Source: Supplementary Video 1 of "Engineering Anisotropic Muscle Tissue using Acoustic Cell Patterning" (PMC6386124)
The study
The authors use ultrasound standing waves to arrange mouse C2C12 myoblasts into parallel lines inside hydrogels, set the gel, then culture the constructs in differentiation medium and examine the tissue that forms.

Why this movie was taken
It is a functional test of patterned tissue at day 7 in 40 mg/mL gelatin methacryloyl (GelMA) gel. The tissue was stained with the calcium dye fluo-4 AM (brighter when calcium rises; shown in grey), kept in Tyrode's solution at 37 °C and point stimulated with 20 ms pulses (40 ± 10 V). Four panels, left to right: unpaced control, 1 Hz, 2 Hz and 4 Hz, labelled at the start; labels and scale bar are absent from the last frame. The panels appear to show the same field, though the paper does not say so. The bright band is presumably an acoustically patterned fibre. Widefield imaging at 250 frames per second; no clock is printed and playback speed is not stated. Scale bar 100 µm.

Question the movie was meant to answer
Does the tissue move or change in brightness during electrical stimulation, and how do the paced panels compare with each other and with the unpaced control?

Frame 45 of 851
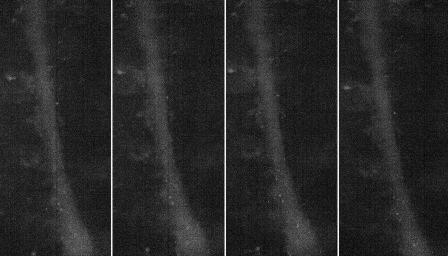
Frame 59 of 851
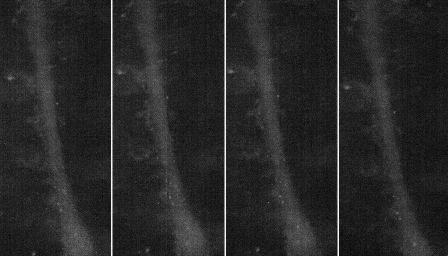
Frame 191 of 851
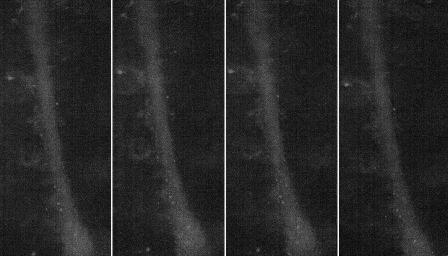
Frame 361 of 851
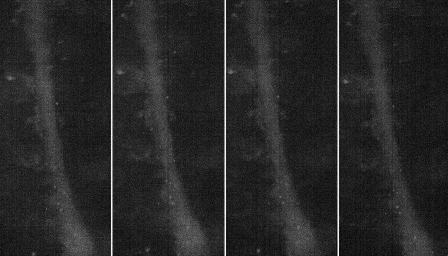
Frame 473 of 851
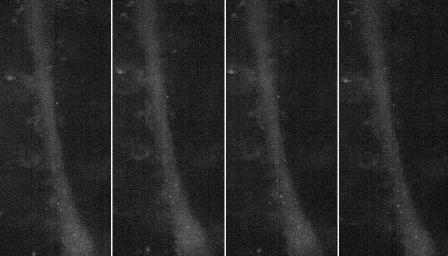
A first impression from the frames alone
Pulse-locked motion is shared by bundle and surrounding gel, with no fluo-4 rise. Seen: once per interval the bundle and the off-bundle cells move together in one direction and slide back, while the unpaced tissue stays still and fluo-4 stays flat. Known: an excited myotube should show a calcium rise before or with shortening. Inference: much of the motion may be passive, with the pulse acting on the charged gel, the bath or electrode gas. The alternatives are pulling by active tissue outside the field, or calcium signals hidden by widefield haze. This affects whether the movie can be read as functional muscle.

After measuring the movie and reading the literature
Pulsed "muscle" motion looks like gel movement
In one engineered muscle sample, the gel beside the muscle strand moved as far as the strand in all 24 electrical-pulse jumps measured, mostly within about 25 milliseconds and with no detectable calcium-dye rise, so the motion may be mainly a push on the gel, although the cause was not tested.

The tests that would settle the cause are missing: pacing a cell-free gel, reversing polarity, blocking contraction, and proving that the dye responds. They cannot be run on this file. What follows is one field in one construct, without other movies.

Seen: paced panels jump every 232, 116 and 58 frames, and the unpaced panel stays still. Gel beside the bundle moved at least 80% as far as the bundle in 24 of 24 measurable jumps. The rise took at most 26 ms in 23 of 24 and at most 17 ms in 16 of 24. The construct ended each interval further along in 21 of 23 cases, adding up to about 52 µm at 4 Hz. Motion-corrected bundle brightness never rose by more than 1% in 24 jumps. Injected local 10% transients were recovered, whereas 1% ones were not.

The paper plots the motion in Fig. S14 and reads it as function. Figures 1-3 do not show pacing. The readout, MUSCLEMOTION, scores pixel change without direction, so it cannot separate a twitch from a push.

Inferred: most of this motion is probably passive, at about 65%. Rat muscle preparations are reported to take 36-237 ms to peak, though C2C12 was not among them. Paced C2C12 elsewhere gave about a twofold dye signal. The nearest known case is a purpose-made ionic gel that bends in a field and reverses with polarity. Osmotic gel actuators are slower than this jump and plain GelMA hardly changed mass at 1 V, so bath flow, gas or electrode movement are as plausible as swelling.

Several measurements go against this reading. The fast snap-back expected if motion followed the 20 ms pulse appears in 11 of 14 jumps at 4 Hz but in 0 of 10 at 1 and 2 Hz. Bundle and gel both shorten along the bundle by 0.2-0.4% in all three paced panels, which a twitch of the whole construct could also produce. At +4 frames the bundle shortens more than gel at 1 and 4 Hz, although the unpaced error is as large as 0.26% there. By +8 to +14 frames the bundle shows no excess in 3 of 3 panels, and simulations show that 0.3% bundle-only shortening would have been visible. A small bundle-only sideways shift at 2 Hz is unexplained. Voltage was not fixed.

So the first reader's observation holds. Its passive interpretation is favoured but not shown, and tissue contracting across or outside the field, or a small twitch under a larger push, remains possible.

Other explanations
1. Active tissue, outside the field or throughout the construct, drags gel and bundle together (about 20%). For: shared motion; shared 0.2-0.4% axial shortening at +8 to +14 frames in 3 of 3 paced panels and not in the unpaced one; myosin-positive myotubes, some off the bundles. Against: rise at most 17 ms in 16 of 24, lasting ratchet, no dye rise in the field.
2. The bundle in view is the main motor, with calcium hidden by poor loading, haze or compression (about 8%). For: early bundle excess at 1 and 4 Hz, sideways shift at 2 Hz, no dye positive control, 1% transients missed. Against: gel moves as far in 24 of 24; later shortening is no greater in bundle than gel in 3 of 3 panels, and simulation says 0.3% bundle-only shortening would show.
3. A passive push plus a small hidden twitch: not excluded and compatible with the best explanation.
4. Image artefact (splicing, rescaling) about 2%: periods exact, brightness flat, unpaced panel still; bright-cell peak falls about 12% at the 4 Hz jump, partly blur or focus.
The remainder is undecided.

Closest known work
Nearest, PMC7868160 (opened, passages): ionic PEGDA-PAA gels bend in a field, relax afterwards, reverse with polarity, and show bubbles. Same: gel moved by a field, no muscle needed. Differs: a gel designed for it, different voltage protocol. What is left as new: fast stepwise, ratcheting, shared motion in a GelMA muscle construct scored as muscle function, cause untested.
PMC13712214 (opened, passages): fast electric micro-gels take about 100-200 ms, larger ones minutes to hours; argues against osmotic swelling for this jump.
PMC8068890 (opened, passages): plain collagen and GelMA changed mass negligibly at 1 V over 60 min; counts mildly against gel swelling, but much lower voltage.
PMC3534077 (opened, passages): 1 Hz paced C2C12, about twofold Fluo-8; 2D, 3 ms pulses.
PMC5593883 (opened, passages): C2C12 calcium transients at 1-5 Hz optical pacing.
PMC2883552 (opened, passages): time to peak 237, 172, 69 and 36 ms in rat muscle.
PMC5805275 (opened, passages): MUSCLEMOTION uses pixel change and gives no direction.
PMC9371355 and PMC7681100 were search hits only, not opened. In nine searches no paper re-examining this movie was found.

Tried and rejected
Slow calcium rise or bleaching as a hidden response: within-panel brightness falls at most 2%, bundle and gel alike. Defocus as the cause of motion: sharpness and bright-cell peak change little at 1-2 Hz, more at 4 Hz. A first strain test (one bundle term in a plane fit) failed its own simulation; it was replaced by a top-to-bottom comparison that passed simulation. "Peak in 8-17 ms" in my first version was too narrow and is replaced by per-jump upper bounds. "Snap-back at pulse end" was narrowed to 4 Hz only. Off-cycle event: one only, not interpreted. Finer timing was not possible because only every second frame was decoded and all periods are even. Searches for a cell-free pacing control found nothing directly relevant.

